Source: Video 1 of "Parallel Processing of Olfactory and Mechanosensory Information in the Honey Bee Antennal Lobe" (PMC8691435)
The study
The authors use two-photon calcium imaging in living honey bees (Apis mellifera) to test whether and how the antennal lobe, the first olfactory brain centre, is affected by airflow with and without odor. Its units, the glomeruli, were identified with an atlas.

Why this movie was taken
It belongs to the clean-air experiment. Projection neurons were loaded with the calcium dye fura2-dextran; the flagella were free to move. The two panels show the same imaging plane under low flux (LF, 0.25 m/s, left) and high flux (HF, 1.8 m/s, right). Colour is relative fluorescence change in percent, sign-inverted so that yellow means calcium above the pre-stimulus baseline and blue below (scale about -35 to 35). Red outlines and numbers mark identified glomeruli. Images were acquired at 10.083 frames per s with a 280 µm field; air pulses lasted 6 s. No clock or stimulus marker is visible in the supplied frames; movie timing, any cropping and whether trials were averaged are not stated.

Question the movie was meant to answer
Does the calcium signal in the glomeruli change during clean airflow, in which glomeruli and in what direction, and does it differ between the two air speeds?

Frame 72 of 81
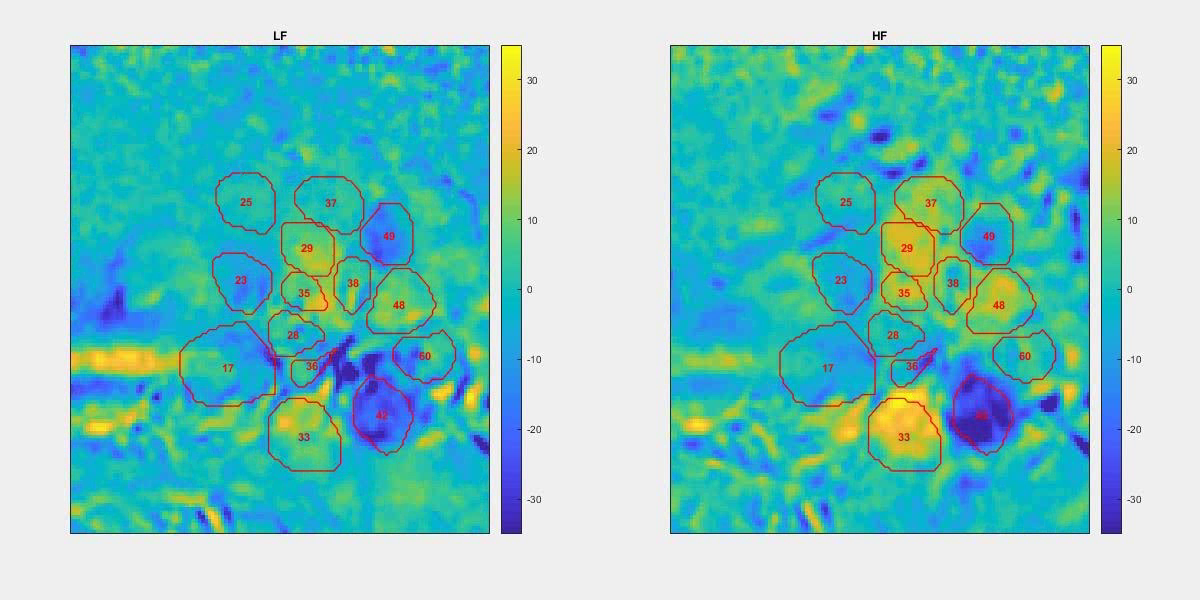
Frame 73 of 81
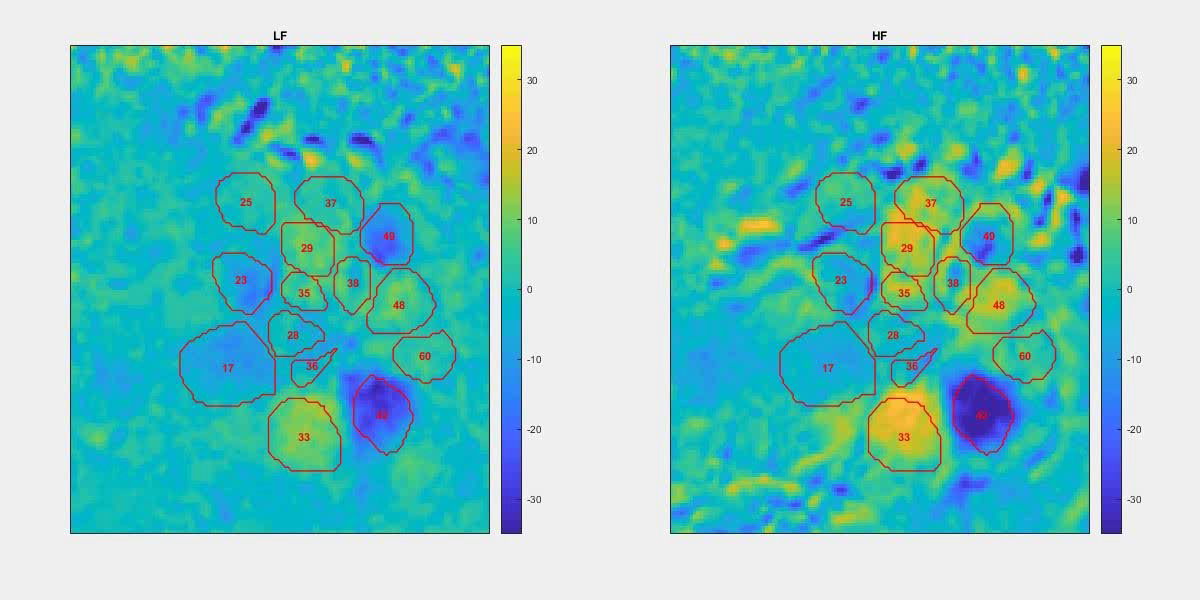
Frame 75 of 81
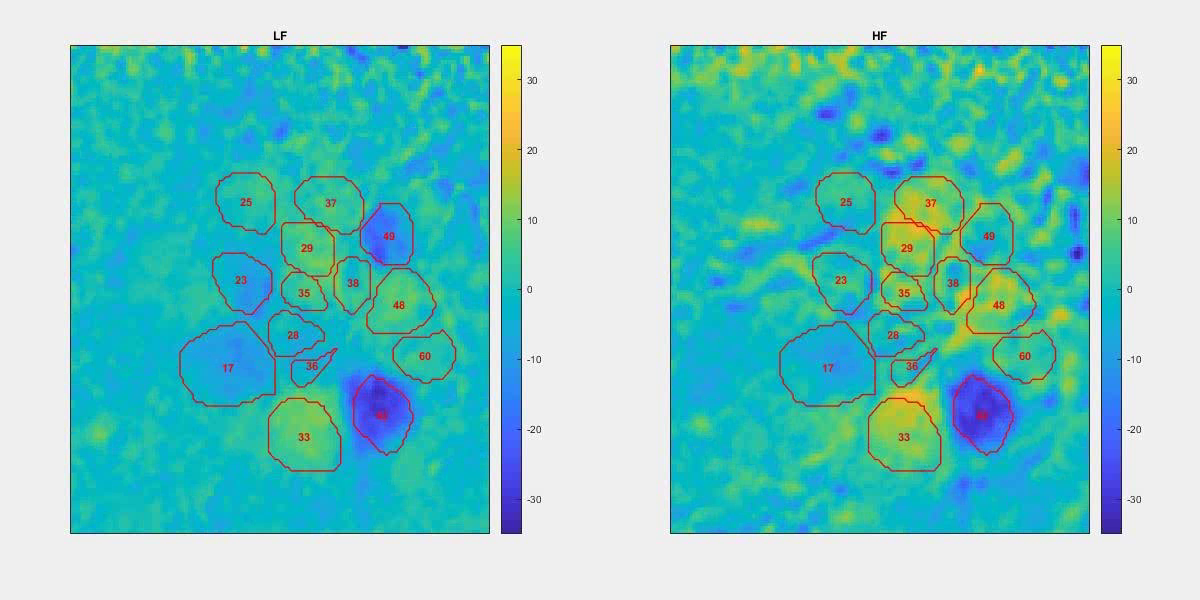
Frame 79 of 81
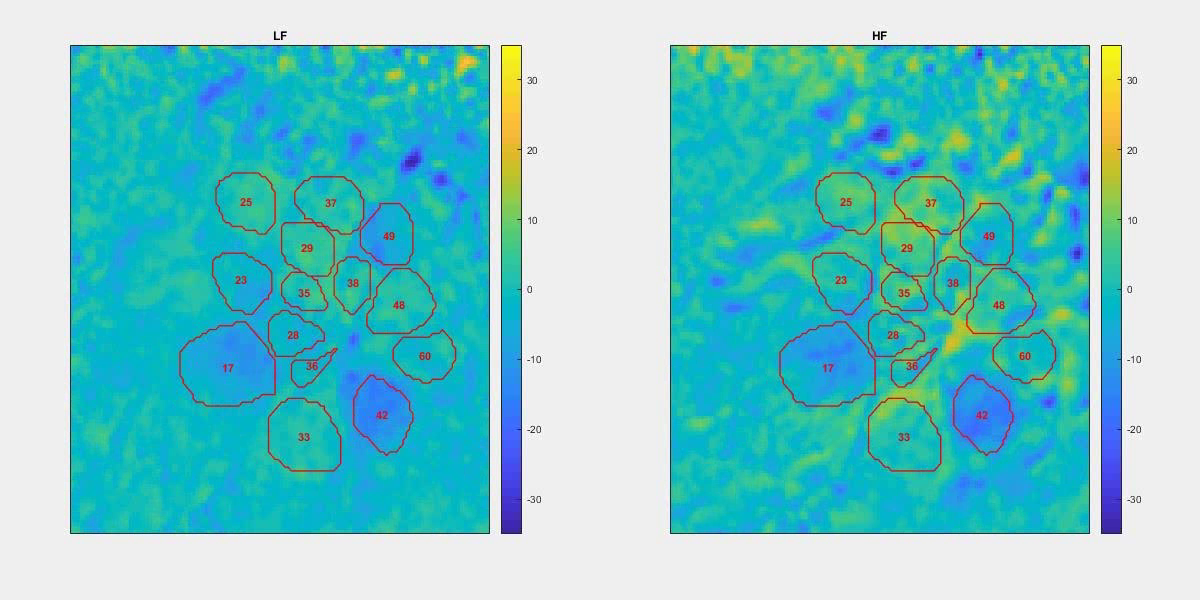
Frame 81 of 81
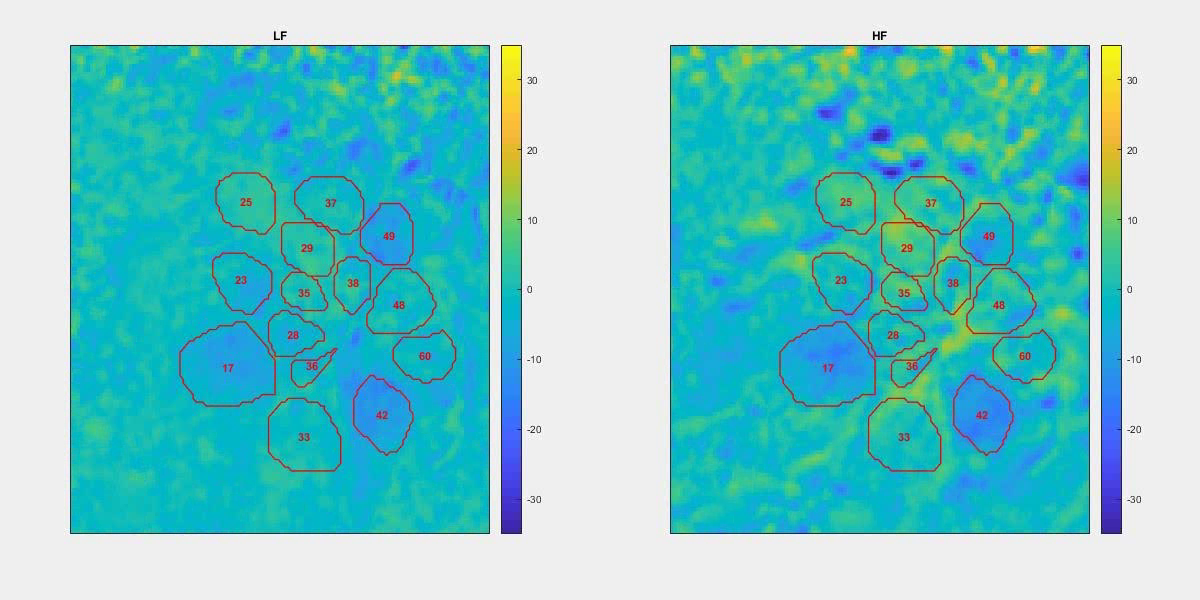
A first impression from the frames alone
Glomerulus 17 responds to the end of strong wind by falling further. Frames: as 33 and 42 return toward baseline, HF 17 deepens from about 5% to 7-9% below baseline across its outline, while LF 17 stays similarly low. Known: bleaching would appear as a rise on this inverted scale. Inference: slow or rebound inhibition, or loss of weak wind-driven excitation that masked inhibition, could produce an offset signal. It may mark recent wind and bias the next odor response. The movie ends before recovery.

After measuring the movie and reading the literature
Strong wind's end deepens one glomerulus's calcium dip
When strong air stops, calcium in one unit of a bee's smell centre (glomerulus 17) falls further below rest for about a second, in 3 of 3 strong-air recordings from what appears to be one bee; the source paper already plots this but does not discuss it.

Three tests that the interpretation needs could not be run: registration of raw frames, blocking of inhibition, and a later odor after wind. What follows is a calcium observation in what appears to be one bee.

Clean air excites some glomeruli and suppresses others; most relax when it stops. Under strong air glomerulus 17 instead goes from -5.6% to -9.9% as the movie ends, while 33 and 42 return. The fall is a ramp across the outline, larger than any such change during the air. In this panel the background also sinks, leaving a net fall of 2.6 points, or 1.9 against the worst background region. Alone, that is modest, and random patches in the moving periphery can reach -4.6.

Repetition makes it firm. The net fall is 2.6, 4.3 and 4.5 points in 3 of 3 high-flow panels, and 0 of 6 other panels fall by more than 1 point. Of 41 suppressed glomerulus-by-panel cases, four fall further by over 2 points: those three, and glomerulus 28 in one low-flow panel. So the behaviour is typical of 17 under strong air but not exclusive to it. LF with waggling also dips briefly before turning up.

The best explanation, at about 55%, is unmasking: a slow suppression exposed when a faster, air-driven excitation ends. The gap between strong and weak air narrows in 3 of 3 pairs after offset, but partly because the weak-air traces recover, and the lowest points match in only one pair. Waggling excites 17, and its end also lowers 17 in the bee-averaged map, which suits loss of excitation better than wind speed as such. Active OFF-inhibition, known in bee projection neurons after odors, remains the main rival. Motion is unlikely as sole cause because the visible artefact at frame 72 lasts one frame. The pre-stimulus climb of 17 in the supplement shows that its baseline is not settled.

The paper already plots all this. Supplementary Figure 5 shows the drop in a representative bee for every high-flow stimulus, and the start of the recovery that the movie cuts off. The bee-averaged maps darken in row 17 after HF, HF+3Hex and HF+Wag. The text does not mention it, and its statistics use windows within the air. What is left is a description and a size. The effect is real, ordinary in kind, and unremarked; the idea that it biases the next odor response is untested. Scoring the post-offset window bee by bee would show whether it is stereotyped.

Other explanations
1. Active OFF-inhibition or afterhyperpolarisation, about 28%. For: post-stimulus inhibition is a known class in bee projection neurons after odor (PMC11377060) and moth PNs show about 1 s suppression after odor (PMC4781831); other glomeruli also end below zero after air, e.g. 35 at -6.3 in HF+3Hex and -12.1 in LF+Wag, net. Against: in this bee 17 is not above baseline before offset, so little net excitation to rebound from. 
2. Motion or focus shift, about 9% as sole cause. For: stripe artefact at frame 72; background falls 1.65 in HF; frames could not be registered. Against: one-frame event before a ramp over frames 75-81; background only -0.4 in HF+3Hex while 17 falls 4.7; supplement shows onset of recovery by 12 s. 
3. Baseline carry-over, about 8% as sole cause, likely a contributor to absolute level: 17 rises about 4% during the 3 s before HF and LF stimuli in Supplementary Fig. 5. It does not explain a downward turn timed to offset. 
4. Bleaching: wrong sign on the inverted scale, and recovery is plotted; excluded.

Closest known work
Nearest: PMC8691435 (source, opened): same glomerulus, stimulus and drop, plotted in one representative bee and in bee-averaged maps. Left as new: only the description, the background-corrected size and the HF/LF gap comparison. 
PMC11377060 (passages opened): bee PNs, odor; excitation followed by post-stimulus inhibition and prolonged inhibition. Same kind of event; clean air and glomerulus 17 not seen in the passages read. 
PMC13596557 (passages opened): antennal-lobe model in which wind-speed response types depend on slow inhibition and SK current; its offset type is a spike burst, opposite in sign. 
PMC4781831 (passages opened): moth PN suppression of about 1 s after odor. 
PMC9667105 (opened by word search, no match on offset terms). PMC8529024 listed only, not opened.

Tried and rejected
First ROI masks covered the whole frame; traces discarded, inset ellipses used. My earlier claim that two of three HF/LF pairs converge was weakened by background correction: late gaps shrink in 3 of 3, minima match in 1 of 3. Exclusivity to 17 rejected: 28 also falls further in the 4 Hz panel. Strict strong-wind specificity weakened: LF+Wag dips transiently and the bee-averaged LF+Wag map darkens too. Bleaching and single-frame motion rejected as sole causes; registration not possible from rendered frames.

